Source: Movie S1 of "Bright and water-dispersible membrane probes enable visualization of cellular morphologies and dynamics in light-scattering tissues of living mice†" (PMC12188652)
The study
The authors made a squaraine-based fluorescent membrane probe, dSQ12AQ, designed to disperse in water and to fluoresce when bound to lipid membranes, and test it by two-photon microscopy in living mice.

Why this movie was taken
It is a time-lapse test of the probe in skull bone marrow, a strongly light-scattering tissue, imaged without bone thinning. For the matching still images, a live mouse received dSQ12AQ intravenously (100 µL, 10 mg/mL) and was imaged 5 h later with 1100 nm excitation. In those images green is probe fluorescence (560–685 nm) and cyan is second-harmonic generation (500–550 nm); here the bright signal looks yellow-green, and the exact display colours are not explained. Single panel, 30 frames; the printed clock runs from 0.0 to 30.2 min, about 1 min per frame. Scale bar 100 µm.

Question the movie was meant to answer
Where does probe signal appear in living skull bone marrow, what structures can be made out, and what, if anything, changes over time?

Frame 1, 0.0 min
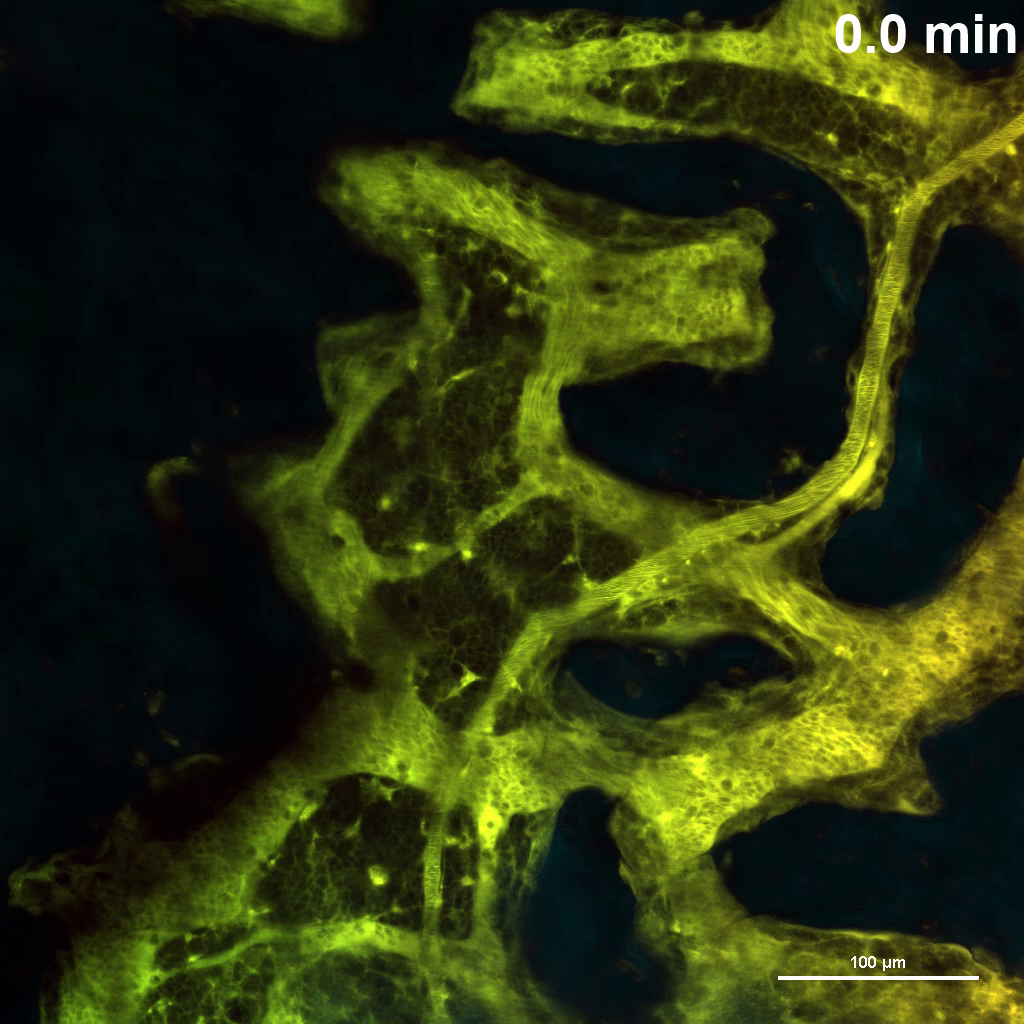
Skull marrow is a soft blood-forming tissue in bony cavities, where packed haematopoietic cells lie between wide, thin-walled sinusoids. Arterioles feed these sinusoids, which drain slowly and let mature cells enter the blood. dSQ12AQ, given intravenously, fluoresces when it meets lipid membrane, so the movie tests which marrow compartments it reaches and whether that distribution, or the cells themselves, change over half an hour.

At the start, the probe is already widespread, as expected if imaging began hours after injection, as for the stills. The strongest signal fills broad, branching channels, probably sinusoids, where dark round profiles and fine streaks suggest blood cells against labelled membranes or plasma. A cell-sized dark oval sits near the mouth of one blunt-ended sinusoid. A narrower vessel, 10 to 13 µm wide along its straight stretch, carries regular oblique stripes, most likely red cells smeared by the scan as they rush past; it is probably an arteriole, though one frame cannot prove flow direction.

Between the channels, dimmer islands show a fine honeycomb, consistent with faintly labelled outlines of packed haematopoietic cells, so some probe has apparently left the blood. Scattered bright, branched or rounded cells there have accumulated more probe; they may be macrophages, but no marker identifies them. The surrounding bone matrix stays nearly unlabelled, with a few weak spots that could be osteocytes.

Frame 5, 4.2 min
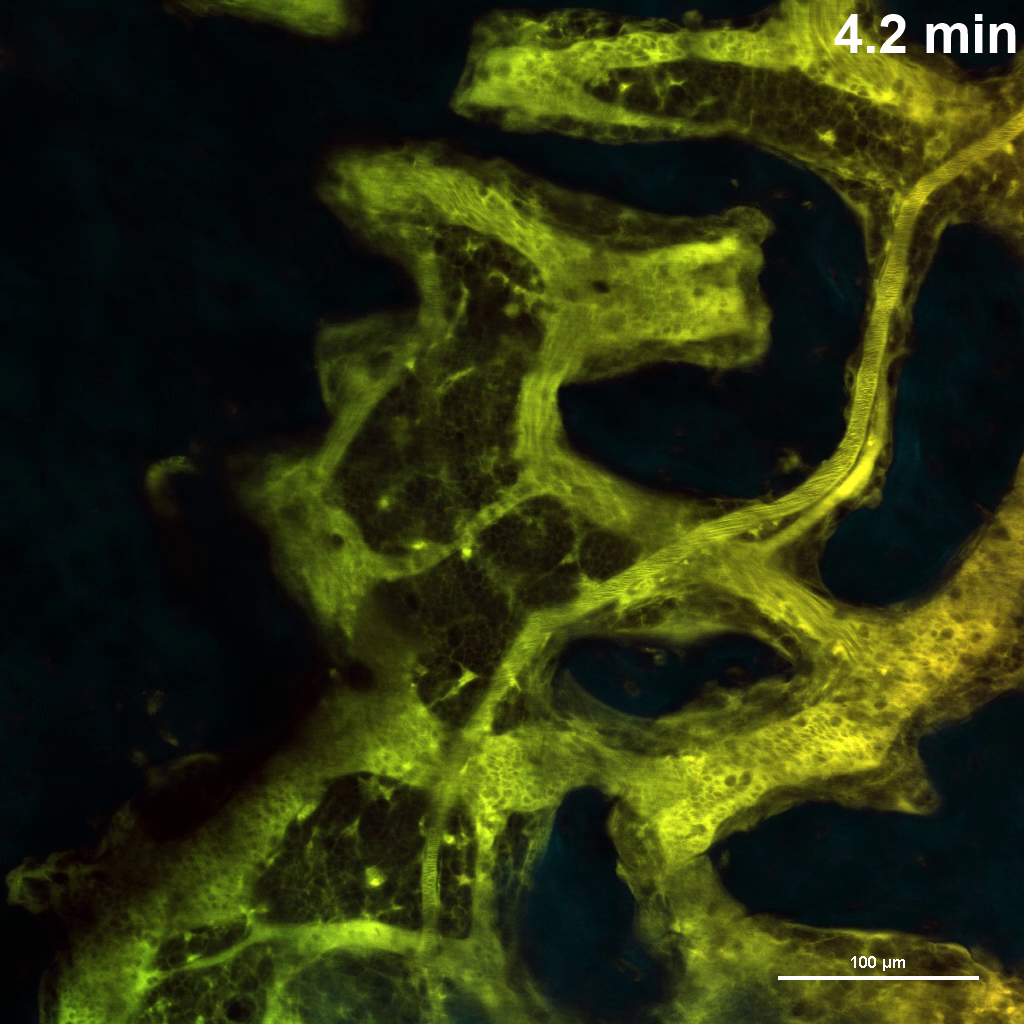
Blood keeps moving through a marrow whose framework stays put. In the wide sinusoids, the dark blood-cell profiles are rearranged in every frame, so cells are being replaced or reshuffled within a minute. That they still appear as rounded outlines suggests slow local flow. The narrower vessel keeps its oblique stripes throughout, which supports sustained, faster flow there. A few larger dark profiles recur near the same place in the broad sinusoid from 1.0 min onward. They could be leukocytes lingering or rolling along the wall, but one-minute sampling cannot show they are the same cells. The dark oval in the blunt-ended sinusoid stays exactly where it was.

A bright patch at the mouth of a slim side branch below the arteriole crossing is smooth, with at most a cell or two, until 3.1 min. By 4.2 min it holds several dark cell profiles and is dimmer. It is therefore probably not a cell but cell-poor, probe-rich plasma, replaced by blood carrying more cells.

The branched, probe-rich cells between the sinusoids hold position, as resident macrophages or stromal cells would. The honeycomb islands do not brighten. They dim by roughly a tenth, and the broad sinusoid by about a twentieth, so there is no sign of rapid new leakage. Bleaching or redistribution of the probe could each explain the early loss.

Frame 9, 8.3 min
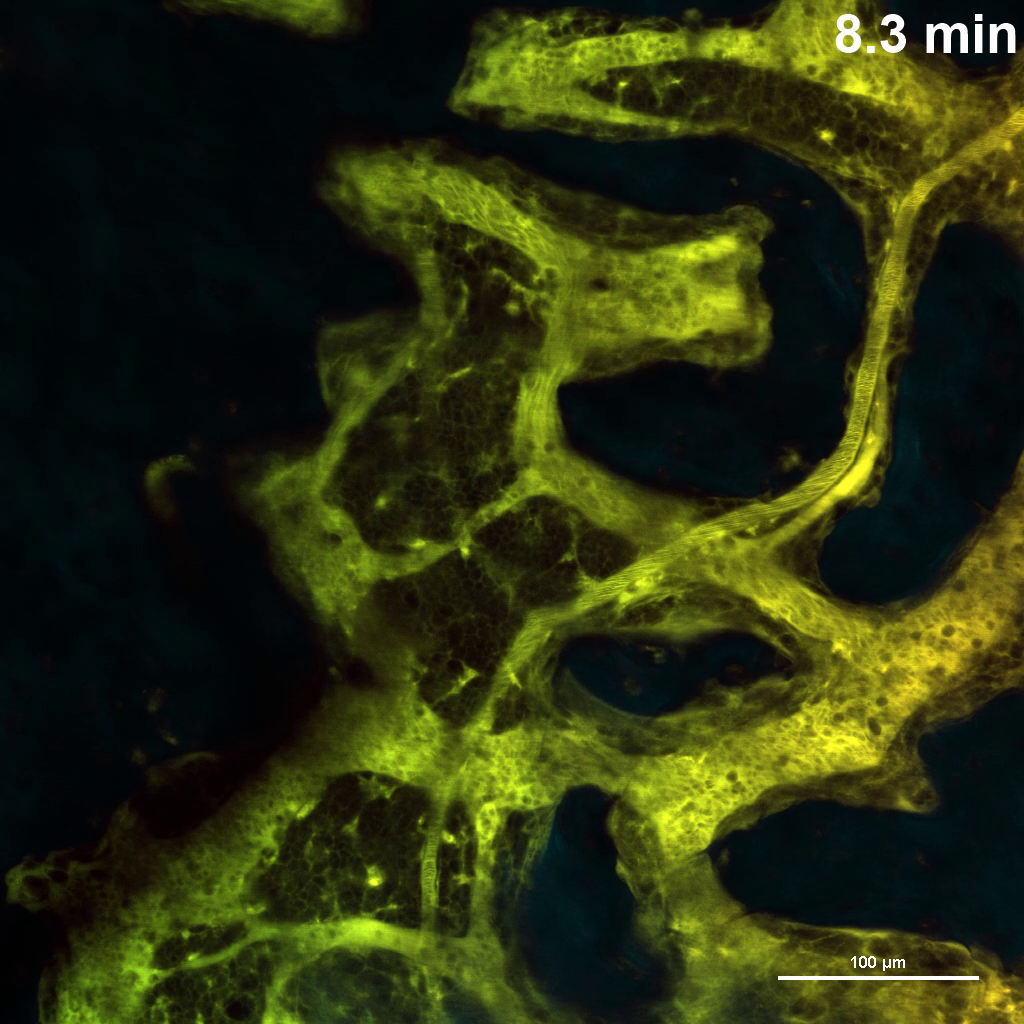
Blood flow in the sinusoids is uneven, differing between segments and from one minute to the next, while the marrow's architecture holds still. In the wide, blunt-ended sinusoid, small blood-cell outlines are visible throughout, and larger round, dark profiles join them by 7.3 to 8.3 min. At its blind end a smooth layer almost free of cells lies along the wall and brightens from 6.3 to 8.3 min. Flow is probably slowest in this dead end, so cells pass it by while probe-bearing plasma remains. The narrow neck joining this sinusoid to the lower channels keeps its lengthwise streaks, as expected if blood speeds up through a constriction.

The dark oval near that neck has stayed in place from 0.0 to 8.3 min while the texture around it changes. It could be a cell adhering to the wall, or a fixed fold or pillar of the vessel. In the broad sinusoid, distinct round dark cells become more numerous, and at least two hold their places between frames, as arrested leukocytes would.

The likely arteriole stays striped, and the stripes change tilt where it bends, which fits scanned moving red cells better than smooth-muscle bands. The honeycomb islands and branched cells hold their positions but are about a tenth to a quarter dimmer than at the start, so there is still no evidence of net probe leakage or uptake.

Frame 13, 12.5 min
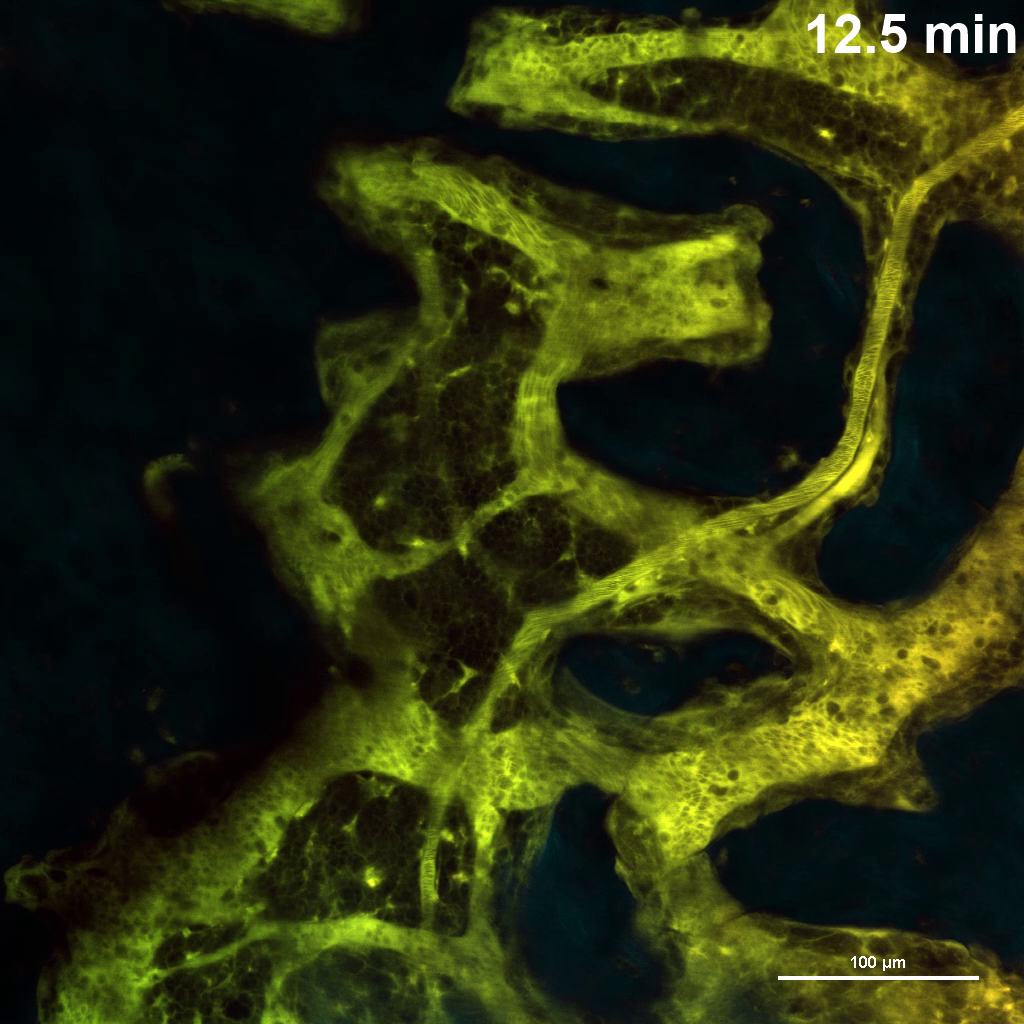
Leukocyte-like cells begin to appear in segments that carried only streaks, while flow keeps fluctuating locally. In the narrow neck a dark cell sits against the wall at 10.4 min and rimmed cell outlines follow at 11.5 min, so some cells now slow down in the constriction. The channel running from beside the likely arteriole into the broad sinusoid shows distinct dark, round cells with bright rims, first at 11.5 min and more clearly at 12.5 min. These could be leukocytes, whose interiors exclude a membrane probe, moving slowly enough to be imaged whole.

In the broad sinusoid most small profiles still change places, but at least two round dark ones recur at nearly the same spots in every frame, as arrested or adherent leukocytes would, though successive cells could mimic this. The blunt-ended sinusoid keeps cells in its middle, while its blind end remains brighter, smoother and poorer in cells. The dark oval near the neck persists, now for about twelve minutes.

The arteriole's stripes are unchanged. The honeycomb is now about an eighth to a quarter dimmer than at the start and one branched cell about a third dimmer, whereas the broad sinusoid has lost under a tenth. Tissue-bound probe is therefore fading faster than probe in the moving blood, which fits bleaching of stationary label or slow loss from the tissue.

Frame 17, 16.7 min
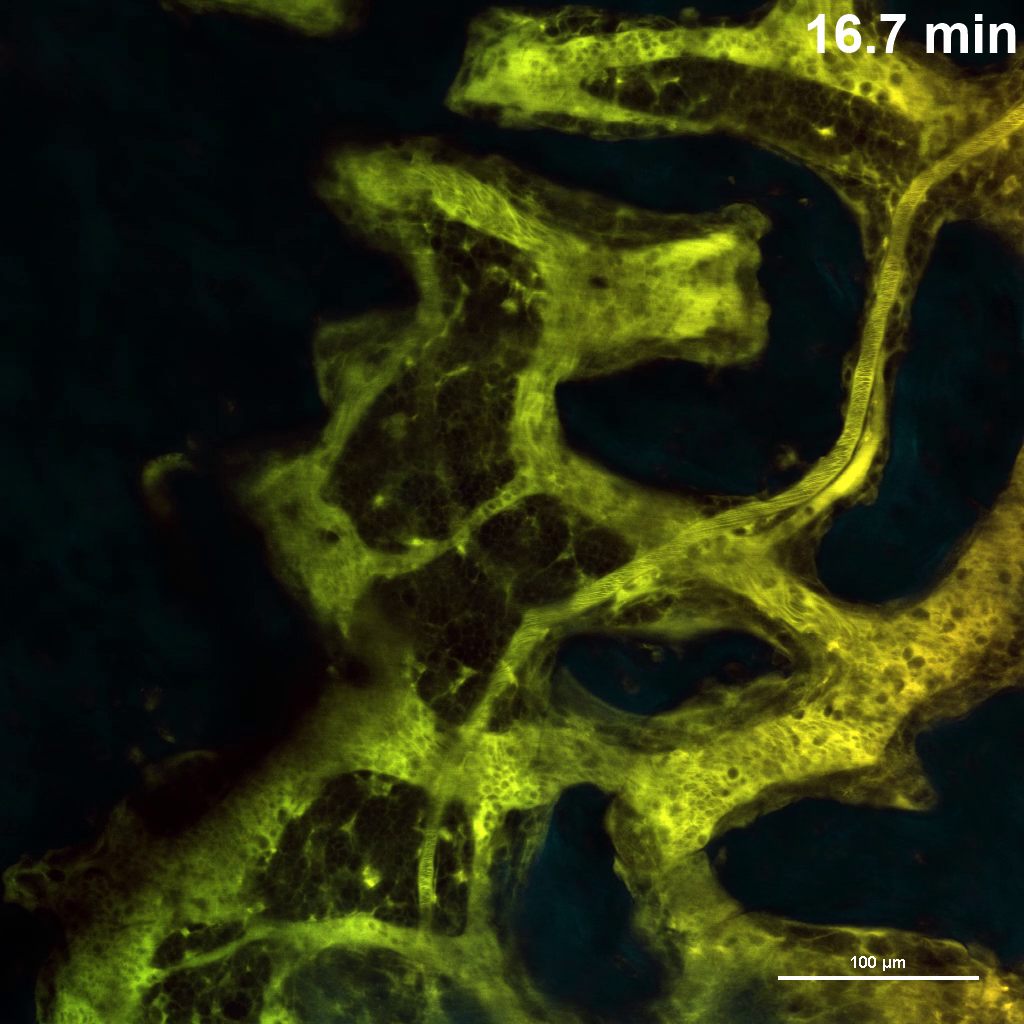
Cells of leukocyte size keep entering and pausing in the sinusoids of an otherwise stable marrow. The narrow neck holds several round, bright-rimmed dark cells at 13.6, 14.6 and 15.6 min, lying at different places in each frame, with streaked blood still passing beside them. These cells are therefore slow but not fixed, and the steady fast flow inferred there earlier does not hold. The channel beside the likely arteriole loses its bright-rimmed dark cells by 13.6 min and is streaked again, with wavy streaks at 16.7 min, so those cells were probably passing through.

In the broad sinusoid distinct dark profiles are more numerous than at the start. At least two stay in place in every frame while neighbours come and go, which favours adherent cells, probably leukocytes, over chance replacement. Another profile is drawn out along the vessel at 13.6 to 14.6 min, as a crawling or flow-stretched cell would be. The dark oval near the neck has now persisted for nearly seventeen minutes, so a fixed fold or pillar remains possible.

The arteriole stays striped. The honeycomb keeps dimming, by about an eighth in the uppermost island to a third in the central ones, and one branched cell has lost over two-fifths of its signal, so net probe gain is excluded but bleaching or loss is not.

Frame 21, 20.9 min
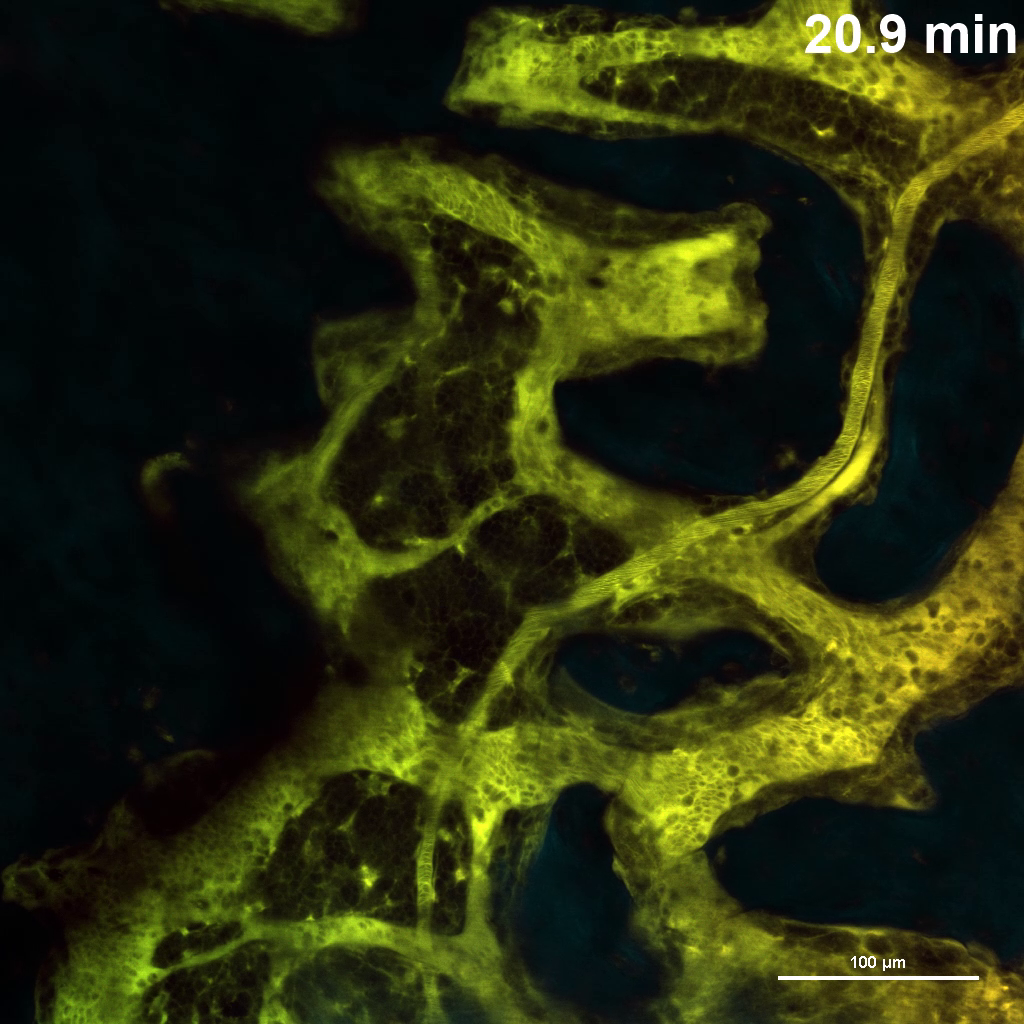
Leukocyte-like cells pause, and some probably crawl, in the sinusoids, while the blind end of one sinusoid clears of cells. In the blunt-ended sinusoid the bright, smooth zone spreads back from the dead end between 17.7 and 20.9 min. Its signal is now nearly a third above the start, with blood cells largely confined to the open side. Plasma probably lingers in this pocket as cells follow the main stream, so the brightening reports fewer dark cells in the blood more than new probe.

In the narrow neck, round dark cells appear at 17.7 min and again, with a bright rim, at 20.9 min, at different places; one frame each cannot separate pausing from transit. The channel beside the likely arteriole loses its coarse, wavy streaks for a finer texture, consistent with a change in local flow or cell packing.

In the broad sinusoid several dark cells hold the same spots while others rearrange. Drawn-out profiles at 18.8 to 20.9 min, one with a long thin tail, resemble crawling leukocytes, though one-minute sampling cannot demonstrate crawling. The dark oval in the blunt-ended sinusoid has now lasted nearly twenty-one minutes, making a slowly passing cell less likely than an arrested cell or fixed structure.

The arteriole's stripes persist. The honeycomb and branched cells continue to lose signal, with no cumulative probe gain.

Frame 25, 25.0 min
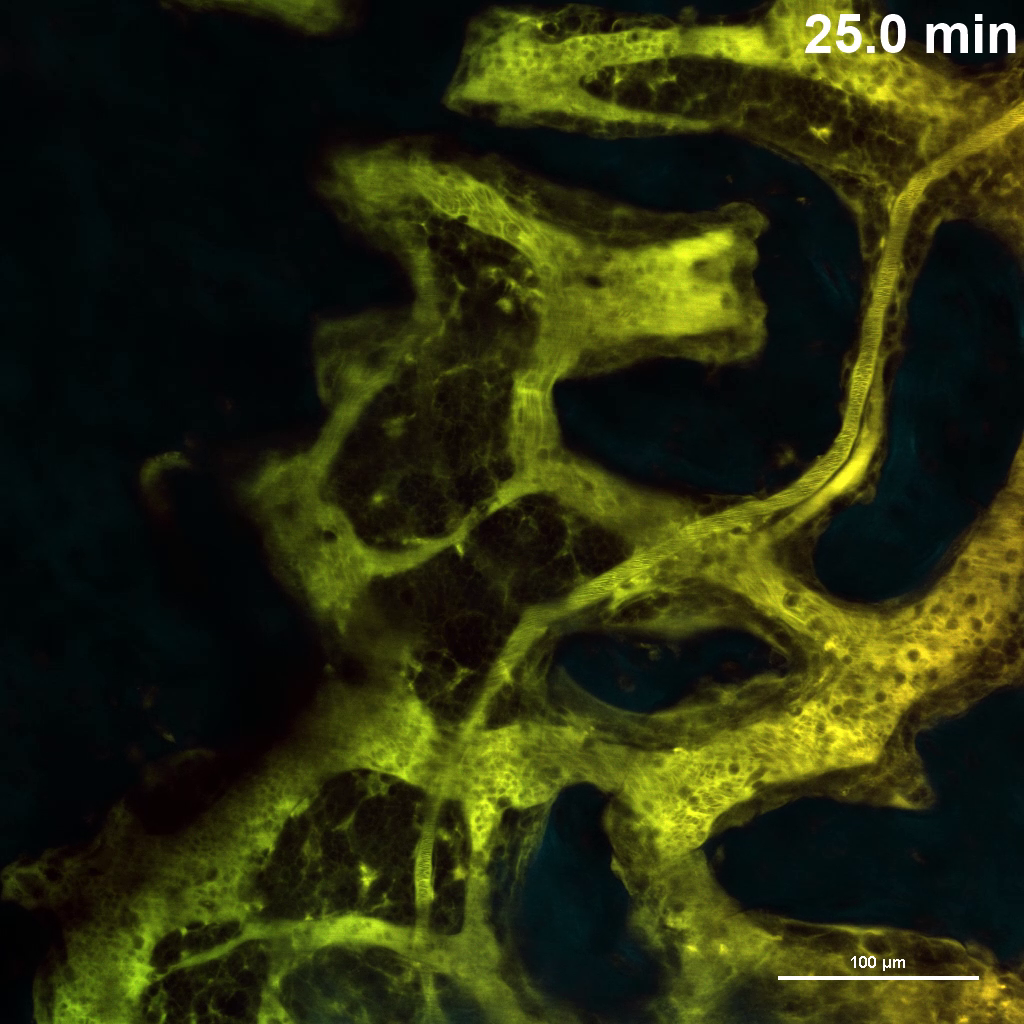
Blood separates further into cell-rich and cell-poor regions, and leukocyte-like cells go on pausing in the sinusoids. At 21.9 to 25.0 min the blind half of the blunt-ended sinusoid is almost uniformly smooth and over a third brighter than at the start, with cells crowded toward its open side. Blood there is thus mostly plasma, and much of the intravascular probe signal must come from plasma or very small particles, not only from blood-cell membranes.

In the narrow neck, the dark cell seen at 20.9 min is no longer in its place, but other dark profiles lie along the wall at 21.9 to 24.0 min while lengthwise streaks run beside them. Cells therefore slow at the margin as blood keeps passing through the centre. Beside the likely arteriole, dark, partly bright-rimmed profiles occupy roughly the same stretch of channel from 21.9 min. They may be leukocytes held at the wall, but their changing shape and grouping would also fit successive cells.

In the broad sinusoid, several round dark cells stay in place in all four frames, amid more such cells than in the first minutes. The dark oval in the blunt-ended sinusoid has now lasted twenty-five minutes, further favouring firm arrest or a fixed structure. The central islands have lost over two-fifths of their probe signal, while the broad sinusoid has lost under a tenth.

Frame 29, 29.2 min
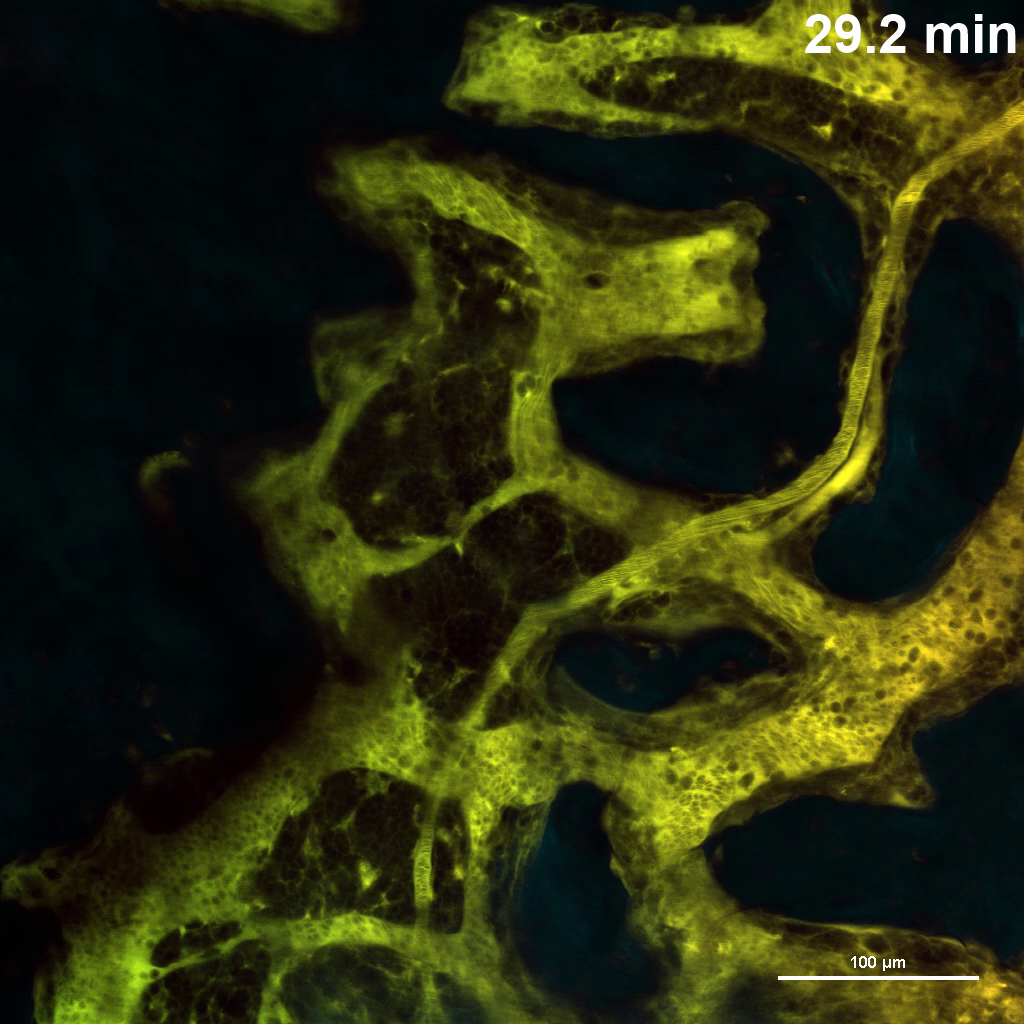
Blood at the lower junction of the broad sinusoid slows or packs more tightly, so individual cells can be told apart. By 27.1 to 28.2 min a mosaic of small, closely spaced dark profiles sharpens there, probably crowded red cells outlined by labelled membrane or plasma. Larger round dark cells, leukocyte-like in size, lie among them, some fixed in place and others shifting between frames. One new arrival appears at 26.1 min and stays. The slim side branch below the arteriole crossing alternates between bright, smooth contents at 26.1 and 28.2 min and grainier contents at 27.1 and 29.2 min, consistent with cell-poor, plasma-rich blood passing intermittently.

In the narrow neck, bright-rimmed dark cells sit in the upper corner at 26.1 min and again at 29.2 min. Cells re-enter the blunt-ended sinusoid, whose blind end loses part of its extra brightness. The dark cluster beside the likely arteriole breaks up, which favours successive passing cells over the lasting wall attachment considered at 25.0 min.

The dark oval in the blunt-ended sinusoid persists, now for about 29 minutes. The honeycomb and branched cells gain no probe. Their signal has fallen to about half in the central islands, while more of the label in the blood remains, as expected if flow replaces bleached probe there but not in stationary cells.

